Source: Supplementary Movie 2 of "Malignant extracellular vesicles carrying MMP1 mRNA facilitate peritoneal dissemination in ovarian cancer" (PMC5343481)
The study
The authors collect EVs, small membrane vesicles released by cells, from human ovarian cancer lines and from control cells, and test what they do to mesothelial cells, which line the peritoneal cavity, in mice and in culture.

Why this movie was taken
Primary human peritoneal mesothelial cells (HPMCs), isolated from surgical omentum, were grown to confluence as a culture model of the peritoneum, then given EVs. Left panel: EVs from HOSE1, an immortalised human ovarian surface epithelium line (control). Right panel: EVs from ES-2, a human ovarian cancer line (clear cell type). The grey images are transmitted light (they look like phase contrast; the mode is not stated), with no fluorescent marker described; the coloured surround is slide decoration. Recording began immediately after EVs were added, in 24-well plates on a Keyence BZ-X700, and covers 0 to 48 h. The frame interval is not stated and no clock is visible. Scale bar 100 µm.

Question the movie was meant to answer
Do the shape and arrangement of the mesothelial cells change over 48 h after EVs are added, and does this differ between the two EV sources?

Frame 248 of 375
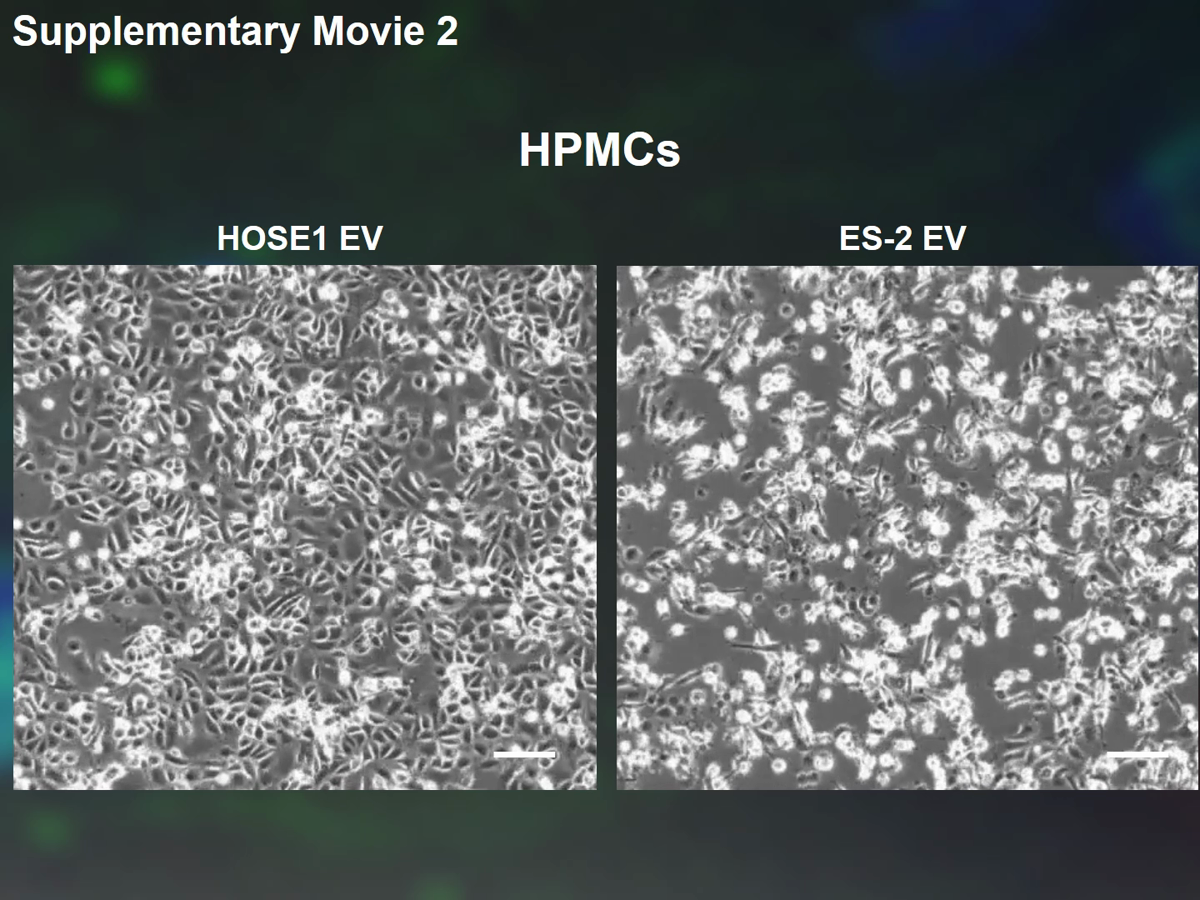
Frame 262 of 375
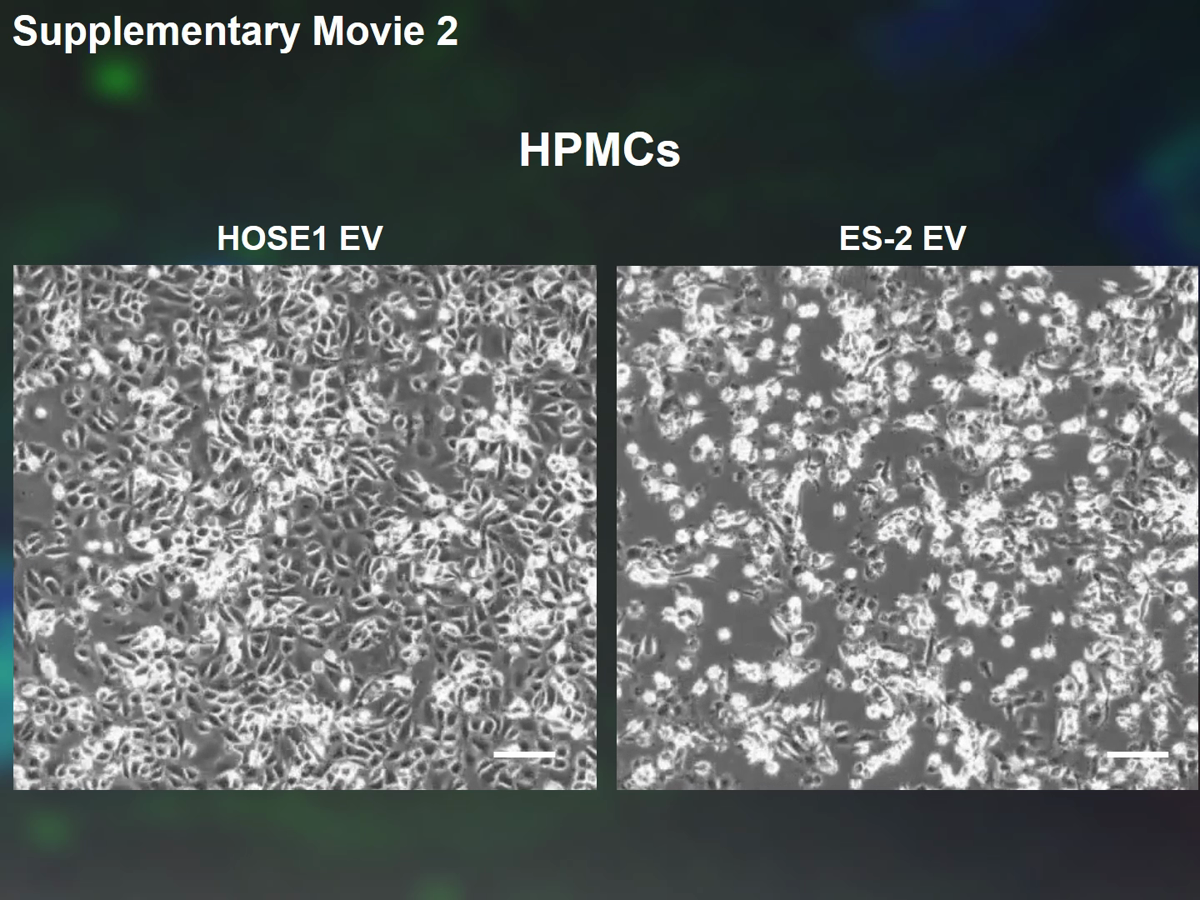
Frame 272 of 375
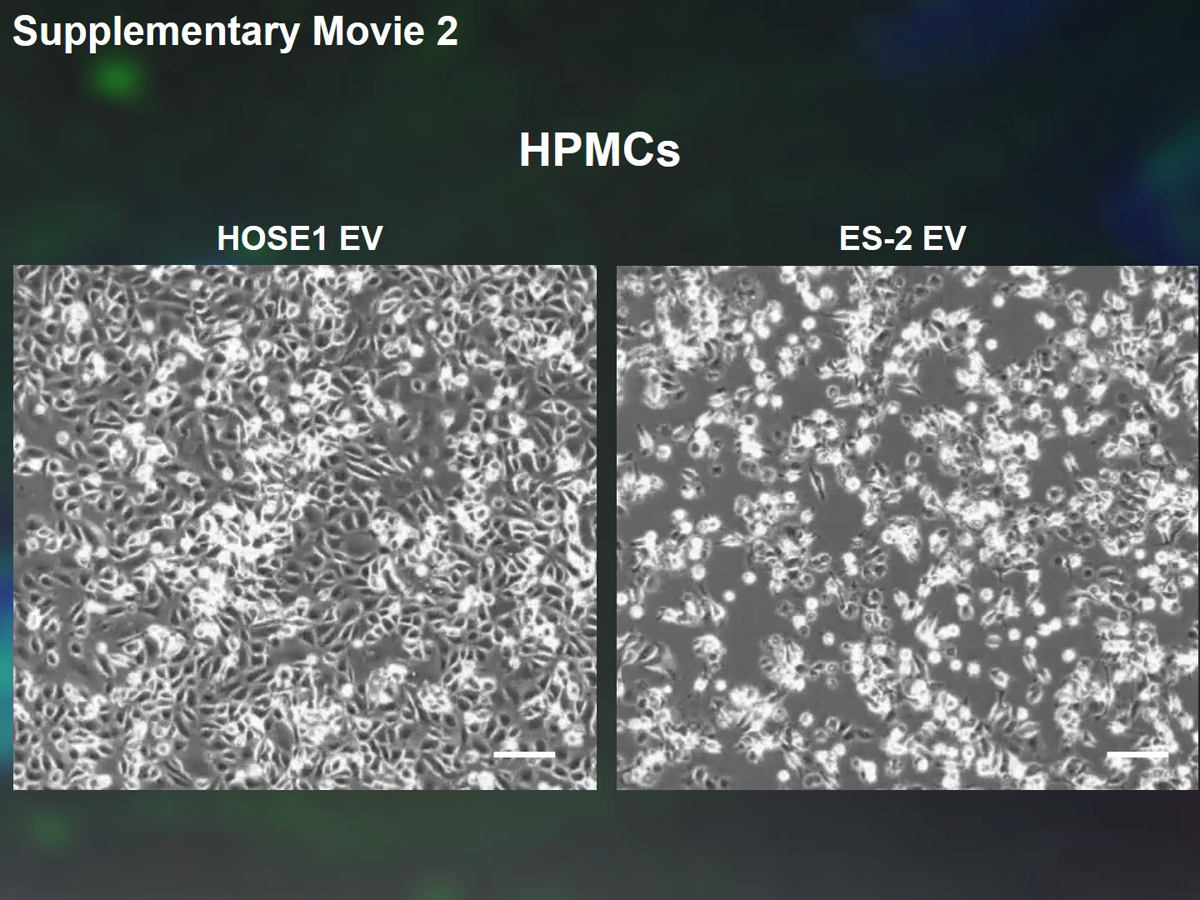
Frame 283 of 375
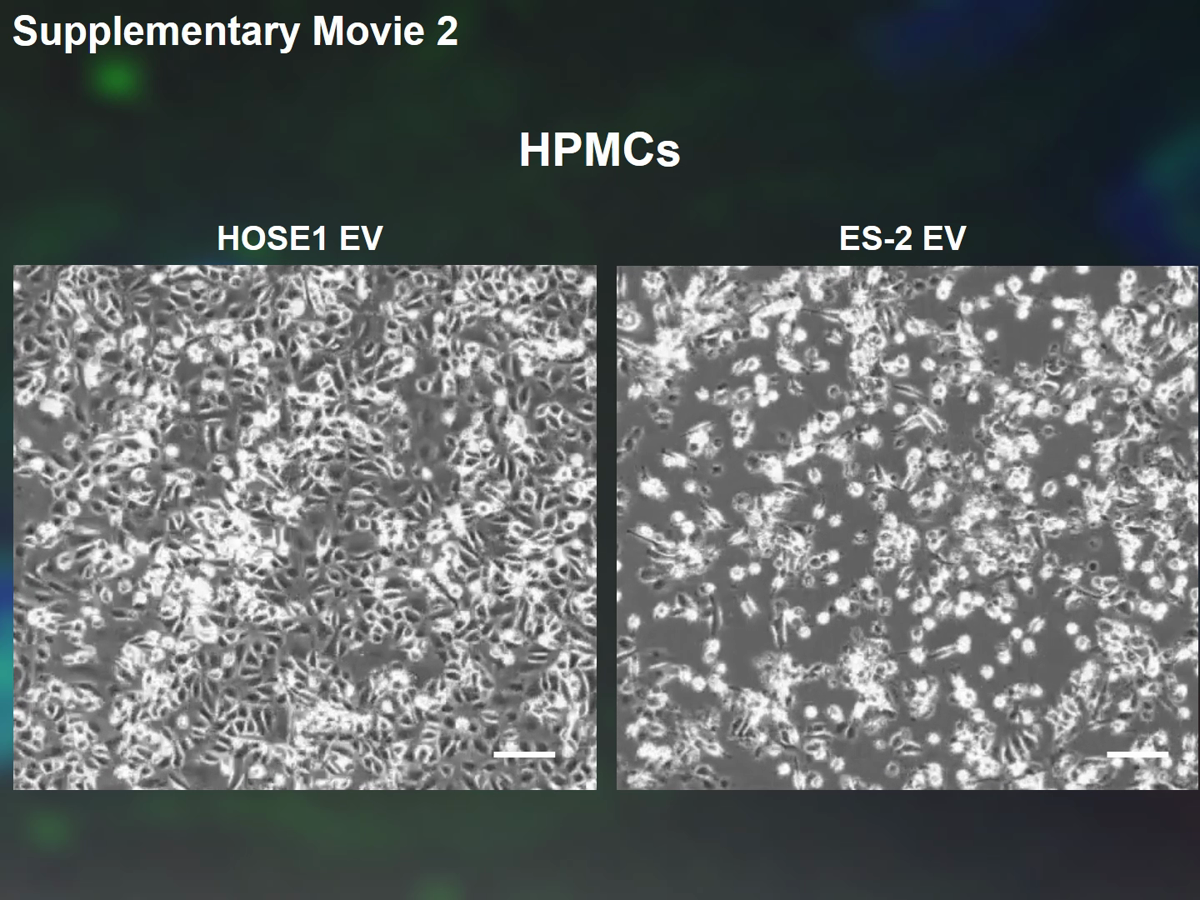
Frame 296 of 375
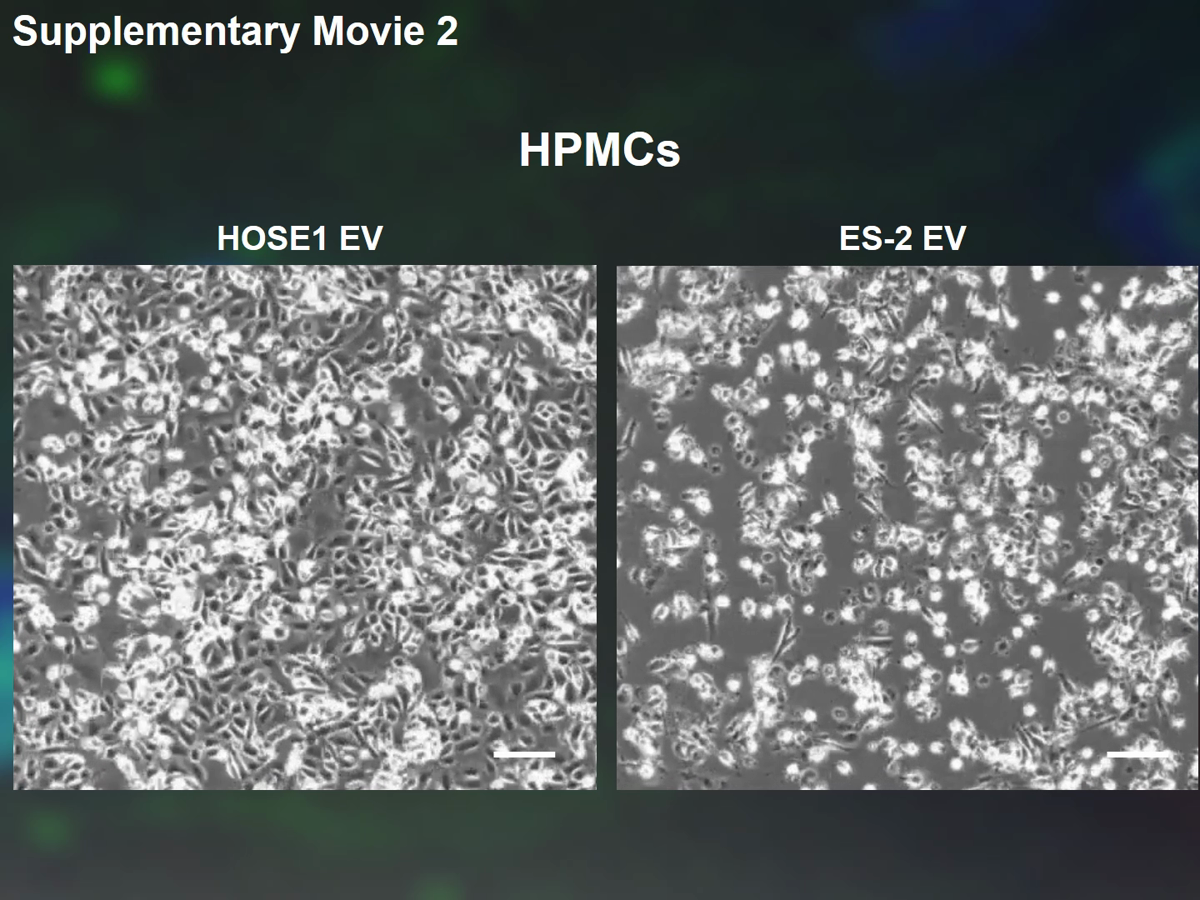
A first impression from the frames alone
Two coexisting states in one damaged culture: round cells beside slim, polarised, attached cells. Seen: slim spindles, pairs, a branched process (frame 254), a small fan (frames 296-308) and a tapered, branched cell (frames 344-370) stand in gaps among many round cells. One upright spindle keeps its place for about 11 h by the notes' even-spacing estimate. Established: holding an elongated shape needs adhesions and cytoskeletal tension. Inference: the response may split between loss of spreading and a surviving, mesenchymal-like polarised state, through uneven EV uptake, prior cell state or a contaminating stromal cell type from omentum. The last possibility is simple and untested here: a few fibroblasts could become visible once the sheet opens.

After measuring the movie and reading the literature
Round and slim cells coexist in damaged cell sheets
After cancer-cell vesicles break up a layer of abdominal-lining cells, slim attached cells are seen among many rounded ones; most that could be followed kept their shape for under three hours and some switched, so two separate cell fates are not shown, and vesicle-driven slimming and death are already reported.

What cannot be decided comes first. The movie has no identity, death or uptake marker, and no late spindle could be traced back to the intact sheet (0 traced; cells move too far between 40-min images). Cause and cell type in the primary culture are therefore untested.

What is seen is real. With ES-2 vesicles the sheet opens to about 26% clear area, against 3% or less with HOSE1, and bright round cells rise from about 21 to 57 per field; the control also rises, 18 to 37. Slim attached cells stand in the gaps from about f244 onward. One upright spindle is clear for 10.7 h before shortening and merging, close to the reader's estimate. The f254 branched figure looks like several cells and lasts under 3 h.

Do the two shapes persist? I followed 24 cells for 160 min. Sixteen were followable: 4 of 7 elongated and 7 of 9 round cells kept their class; 3 elongated became compact or round and 2 round became bipolar. So 11 of 16 persisted and 5 of 16 crossed. This goes against my first impression that switching was typical, and also against a strict two-state split. It is one field, scored by eye, with 8 lost. Automatic spindle counting failed, so no spindle fraction is given.

The spindle shape has ordinary sources. The starting sheet includes elongated cells, as do HPMCs given PBS or HOSE1 vesicles (Supplementary Fig. 7). In Movie 1 the mesothelial line MeT-5A shows the spindle-plus-round mixture with ES-2 but not HOSE1 vesicles, so stromal contamination is unnecessary, though not excluded in the primary cells.

The paper states spindle conversion for MeT-5A and gaps for HPMCs, shows attached beside round HPMCs in Fig. 4e and a roughly five-fold caspase rise in both (Fig. 5h). A reviewer proposed EMT; the authors reported none in MeT-5A, on two ES-2 samples that disagree. The nearest paper I opened, PMC8642686, finds both apoptosis and mesenchymal-like change in a mesothelial line given exosomes from the same ES-2 line. What is left is a live view of both shapes in one primary field.

My reading (about 55%) is one mesothelial population losing cohesion, some cells rounding or dying, others elongating into free space for variable times. Mesenchymal transition (25%), unmasked stromal cells (15%) and uneven uptake (5%) stay open. The finding is real but largely ordinary.

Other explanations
(1) Mesothelial-to-mesenchymal transition in survivors beside apoptosis, about 0.25. FOR: 11 of 16 class persistence and the ~11 h spindle; ES-2 exosome ANXA2 raises both apoptosis and mesenchymal-like change in HMrSV5 (PMC8642686); SKOV3/A2780 EVs make MeT-5A spindle-like with ZO-1/E-cadherin loss (PMC7968157). AGAINST: the authors tested EMT after a reviewer raised it and reported none. That test is weak: bulk MeT-5A, and its two ES-2 samples disagree, one high for TWIST2 and ZEB1 (my reading of Fig P-a).
(2) Pre-existing stromal cells unmasked, about 0.15. FOR: omental origin; pale flat patches and long profiles at f1; identity checked by cytokeratin 19 and vimentin, and vimentin does not exclude fibroblasts (established). AGAINST: the MeT-5A repeat needs no contaminant. The deciding test, tracking spindles back to the intact sheet, could not be done: 0 traced, frame-to-frame correlation about 0.5-0.7.
(3) Uneven EV uptake sets fate, about 0.05, can add to any of the above: untested. Supp Fig 7 gives similar mean uptake for HOSE1, RMG-1 and ES-2 EVs, not uptake by fate.
(4) Imaging or splicing artefact: unlikely; shapes persist over many distinct images. Compression smears fine processes around f162-190.

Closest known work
Nearest: PMC8642686 (opened at passages). Exosomes from OVCAR3 and ES-2 (same donor line) raise apoptosis and mesenchymal-like change of HMrSV5 mesothelial cells via ANXA2. Same: both outcomes, same EV source. Differs: another line, endpoint population assays. Left as new here: only the live view of both shapes in one primary-cell field and the small persistence count (11 of 16 over 160 min), without cause.
PMC7968157 (opened at passages): SKOV3/A2780 EVs make MeT-5A spindle-like at 72 h with MMT markers; no death beside it in the passages read.
PMC8161093 (opened at passages): colorectal cancer EVs induce caspase-3 apoptosis, senescence and MMT per its abstract (its summary wording reads as reduced MMT); primary mesothelial cultures hold both cobblestone and spindle cells at baseline. Differs: cancer type, patient cells.
PMC8584135 (review, opened at passages): sets this source paper's apoptosis beside MMT as outcomes of ovarian cancer EVs.
Not opened (search results only): PMC6562987, PMC6113299, PMC12159144.

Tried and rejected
Isolated-object aspect-ratio mixture and transition table: missed visible spindles, so its bimodality and transition numbers are not used. Its round-to-round rate (105 of 118 single steps) also points to persistence of round cells, and is reported as a measurement against free cycling. Dark-core components: hits mostly at the right panel edge. Fixed-threshold line filter: zero hits on visible late spindles. Local-contrast ridge detector: false hits in both wells. Follow-up of 24 cells: used, but small, unblinded and with 8 of 24 lost; R6 is the same cell as the f302-308 example of a check, and S3 is the long-lived upright spindle. My first draft implied shape change within an hour or two was typical; the count did not support that and it is withdrawn. Back-tracking to the sheet: not possible at 40-min steps. Search for baseline omental heterogeneity: nothing close in the results.

